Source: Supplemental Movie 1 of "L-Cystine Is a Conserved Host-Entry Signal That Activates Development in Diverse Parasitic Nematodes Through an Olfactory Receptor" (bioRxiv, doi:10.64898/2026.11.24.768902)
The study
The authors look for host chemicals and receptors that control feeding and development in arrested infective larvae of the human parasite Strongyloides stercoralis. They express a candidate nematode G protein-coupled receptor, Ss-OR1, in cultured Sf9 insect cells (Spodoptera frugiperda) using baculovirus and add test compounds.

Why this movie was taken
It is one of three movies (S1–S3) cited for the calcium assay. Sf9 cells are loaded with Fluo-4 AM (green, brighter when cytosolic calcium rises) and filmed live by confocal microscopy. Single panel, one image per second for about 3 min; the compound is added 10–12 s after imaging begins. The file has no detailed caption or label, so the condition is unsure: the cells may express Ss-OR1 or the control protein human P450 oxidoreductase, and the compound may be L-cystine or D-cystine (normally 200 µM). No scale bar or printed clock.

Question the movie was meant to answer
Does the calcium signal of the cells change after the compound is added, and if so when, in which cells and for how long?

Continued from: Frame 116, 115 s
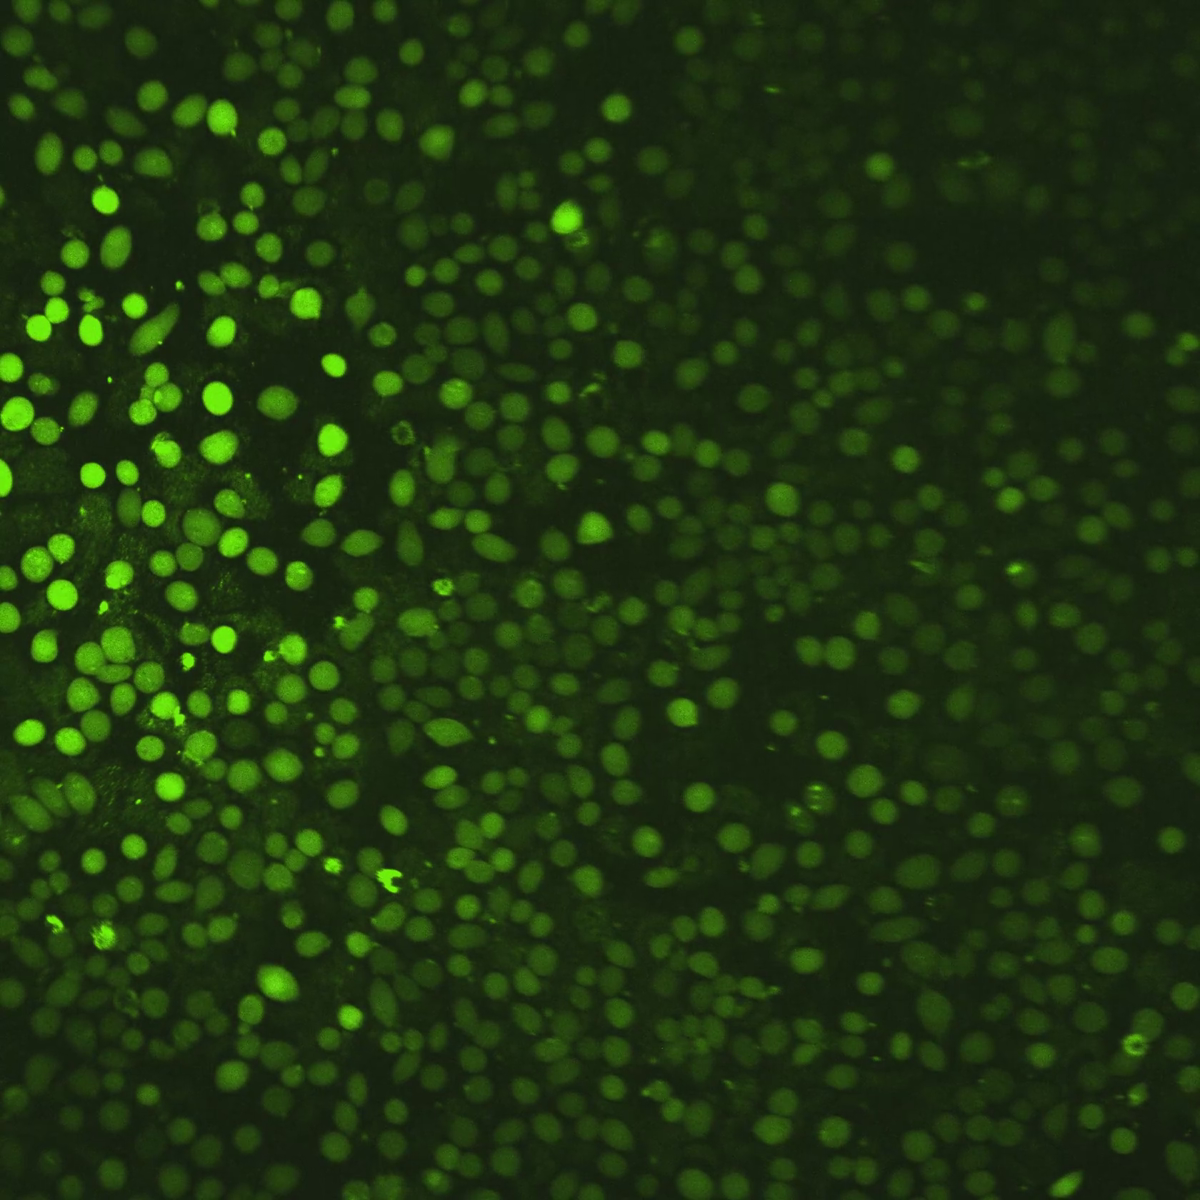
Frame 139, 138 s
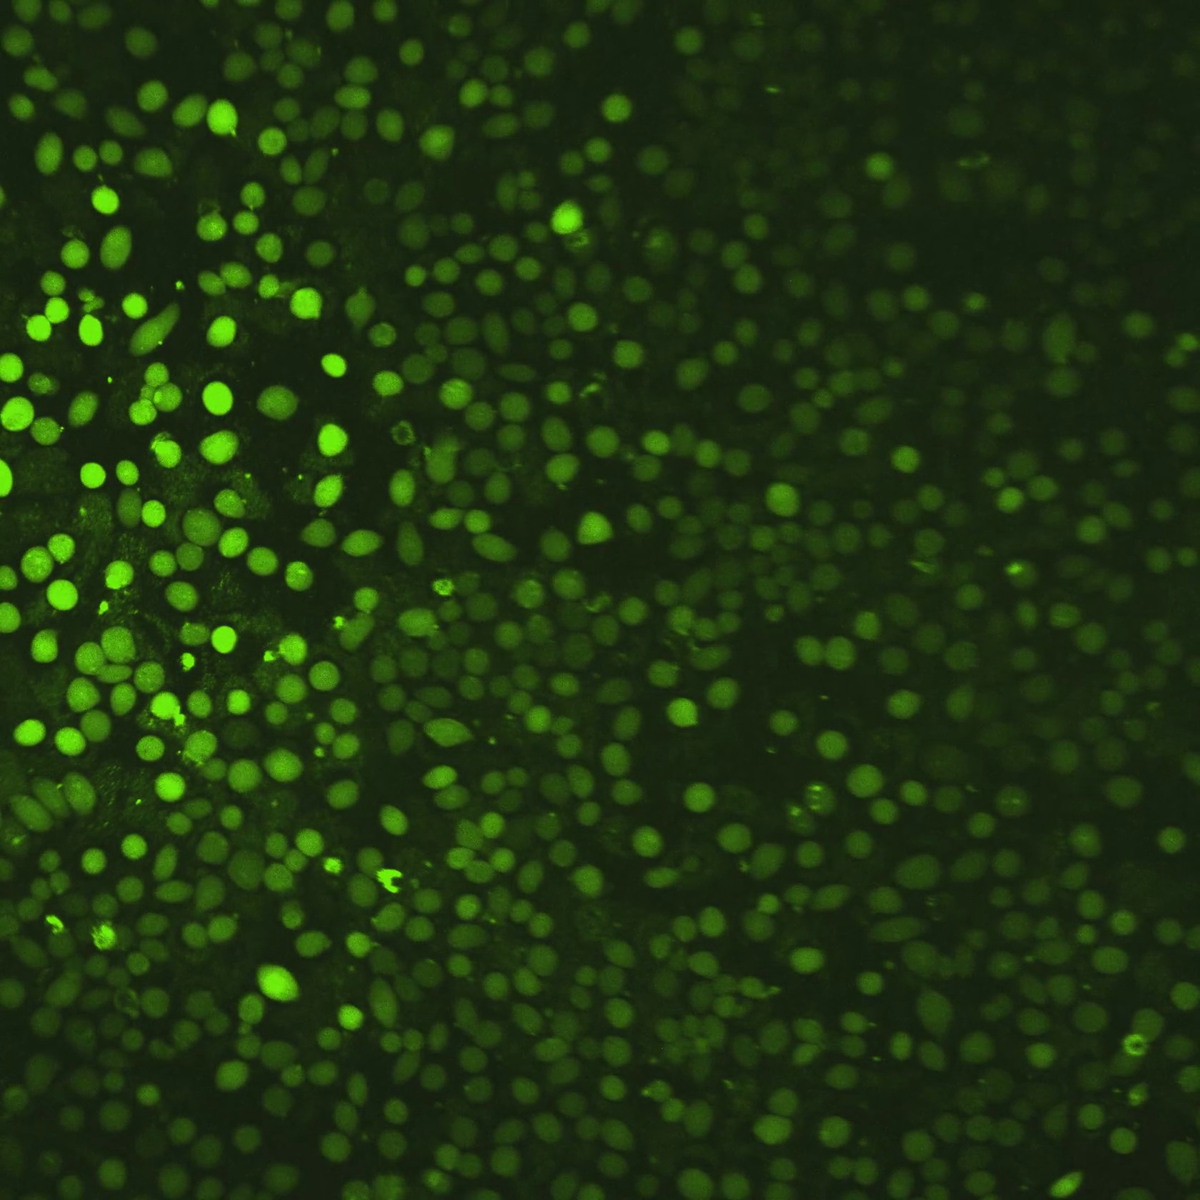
The large oval Sf9 cell is in the steepest part of its calcium rise, and other cells are still joining the minority that have lost their balance. Its Fluo-4 signal goes from about 2.5 to 3.4 times baseline between 115 and 138 s, fastest near the start, now strongly at the rim as well as the middle, so the rise involves the whole cell. The centre is close to the brightest level the image can show, so the movie may soon hide a plateau there. About 34 of roughly 800 cells are now at least 30% above baseline. One of them, close to the first riser, jumps by about half within several seconds near 120 s, an abrupt step that looks more like sudden store release or channel opening than slow drift.

The oval cell's slow pace limits the size of any leak. Fluo-4 is half-saturated near 0.35 µM calcium by the maker's figure, though near 1.8 µM in one assay of dye freed by esterase [PMC5072694], whereas culture media usually hold millimolar calcium, so a torn membrane should saturate the dye within seconds and then let it escape. This cell has taken about 80 s and keeps its dye and outline, which suggests a small influx or failing pumps, perhaps from infection. Its neighbours stay level or slightly dimmer. A scattered few cells still cannot show whether the receptor is present.

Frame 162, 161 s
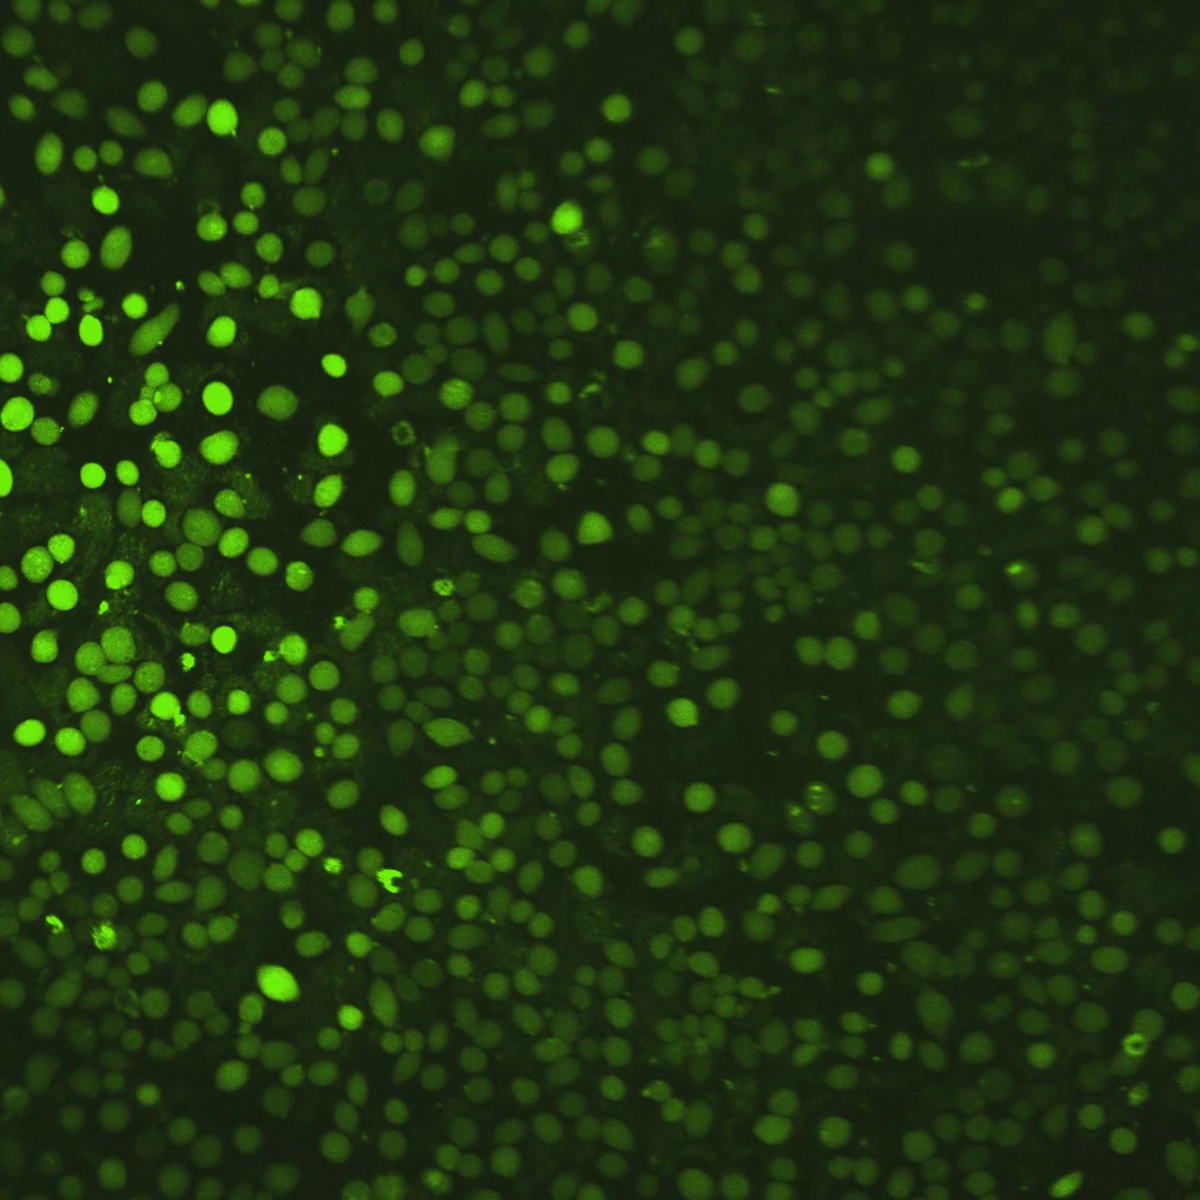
The large oval Sf9 cell still has not restored its cytosolic calcium about 150 s after the expected addition, and a small, growing minority of cells is elevated with it. From 138 to 161 s its brightest Fluo-4 signal spreads outward from the middle toward the rim, so calcium is probably still creeping up. The centre is now at the display limit, so a plateau there would be hidden. After more than 100 s of elevation, the cell keeps its outline and dye, consistent with a slow imbalance between entry and removal rather than rupture. About 42 of roughly 800 cells are now at least 30% above baseline, and one in the brighter region, level or slightly fading until about 150 s, has just begun to rise.

These cells are a useful, if accidental, check: the dye in dozens of cells can report a rise, so the quiet of the majority is unlikely to be simply failed Fluo-4. Onsets as late as 140 s after the addition are hard to tie to the arrival of a compound and suggest that some cells drift on their own. The quiet majority fits a control protein or inactive compound, but a receptor poorly expressed or coupled to a G protein other than Gq could look the same. The median cell has dimmed by about 3%, probably by bleaching.

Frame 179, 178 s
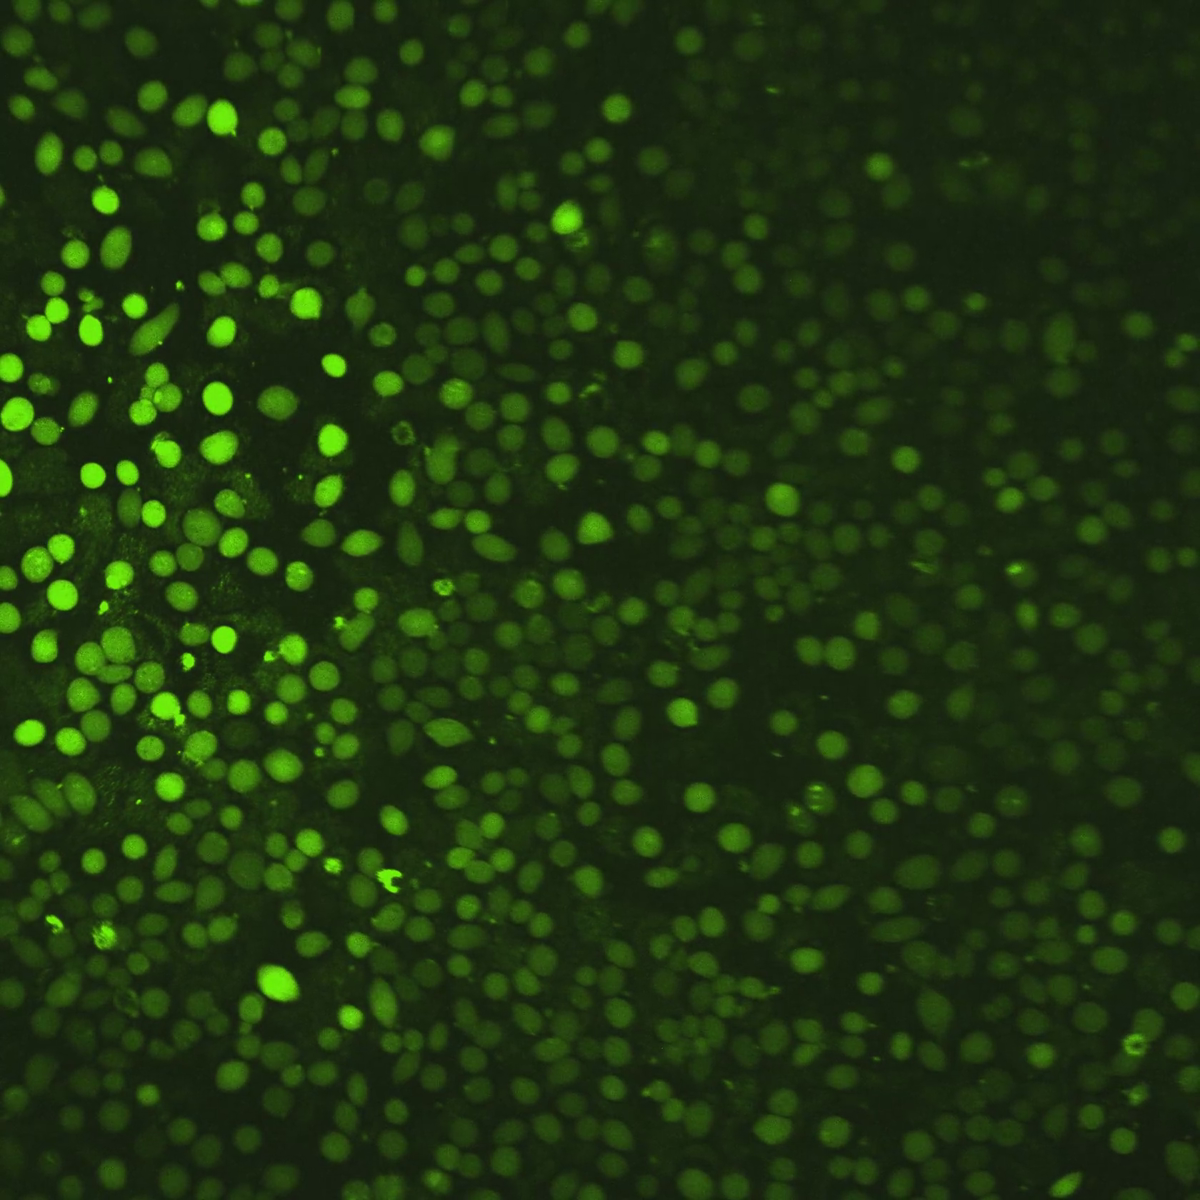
Most of the Sf9 population finishes the recording at resting calcium, about 166-168 s after the expected addition, while about 47 of roughly 800 cells, some 6%, end at least 30% above their starting Fluo-4 level. The large oval cell's saturated area reaches slightly closer to the rim between 161 and 178 s, so calcium is probably creeping up or levelling off out of sight. It keeps its outline and dye; its pumps are not restoring balance, but its membrane still holds. Another cell, on the dimmer side, begins to rise only now, at about 160-165 s.

Over the whole movie, then, the compound evoked no strong shared calcium signal: scattered cells rose at different times, without spreading, and most stayed up, though at least one peaked and largely recovered. In other work a Gq-coupled insect receptor expressed in Sf21 cells, a close relative of Sf9, gave a rapid calcium rise [PMC3636857], so this dish most resembles a control protein or an inactive compound. A weak response in a minority is not excluded. Identifying the condition would need the label, proof of receptor expression, and a known agonist to show that the release pathway works in these cells.

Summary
Sf9 cells hold cytosolic calcium low by pumping it into the ER and out across the plasma membrane. Baculovirus makes them produce a foreign protein, and Fluo-4 reports their calcium. A worm receptor coupled to Gq could release ER calcium through IP3; a control enzyme should not.

Most cells stayed near their own starting brightness from 0 to 178 s, with no shared flash or wave after the expected addition at 10-12 s. A scattered minority did rise: of about 800 cells, none was 30% above baseline at 23 s, about 4 at 46 s, 15 at 92 s, 34 at 138 s and 47 (6%) at the end. One cell rose from about 22-25 s and levelled off near 2.4 times baseline. A large oval cell rose from about 54-58 s to nearly four times baseline, with its centre at the display limit. A third peaked at 2.5 times baseline at 44 s and had largely recovered by about 90 s. The rises did not spread or cluster, which suggests that individual cells lost the balance between calcium entry and removal, mostly without rupture, because the cells kept their dye and outline.

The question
The calcium signal did not change strongly across the population after the compound was added; the typical cell ended about 3% dimmer. A small minority rose, starting anywhere from just after the expected addition to about 160 s. Most stayed up until the end; at least one rose and fell within about 50 s.

The movie answers partly. The same study's Movie 2, also unlabelled here, shows what this assay can give: about nine cells in ten brightened, half of them by about 34 s, in a sweep across the field, to about three times baseline, and held. Against that, a strong concerted response is absent in this dish. Small changes or a rare receptor response remain possible, since the rises were seen only after the addition; but the baseline was just 10-12 s long and smoothed by compression, so it cannot show whether such drifting was already under way. The movie cannot show whether Ss-OR1 detects cystine, because the protein and compound are unknown. A control protein, an inactive compound, poor expression or non-Gq coupling could all look like this.

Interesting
1. The oval cell's calcium climbed for about two minutes without visible recovery, while another cell rose and recovered in under one. Slow influx or failing pumps could explain the first and a burst of store release the second; I am confident of both courses, not of their causes. Removing external calcium, blocking store-operated channels and adding a death dye would separate entry, release and membrane damage.

2. The rises were sparse and staggered, and their number kept growing. They could reflect infection stage, receptor level, spontaneous release or a slow effect of the addition. I am sure of the large ones; rises of 10-20% could include small focus shifts. A longer baseline, and a tagged receptor filmed with compound, with vehicle and in uninfected cells, would show whether rises track expression or addition.

3. More than a quarter of the cells dimmed by over 10% by 178 s. Bleaching is likeliest, but dye export, a small calcium fall or slight focus drift is possible; I am confident of the dimming. Lower laser exposure, probenecid to slow dye export, and a ratiometric dye would separate these. The dimming matters because it could mask a weak response.

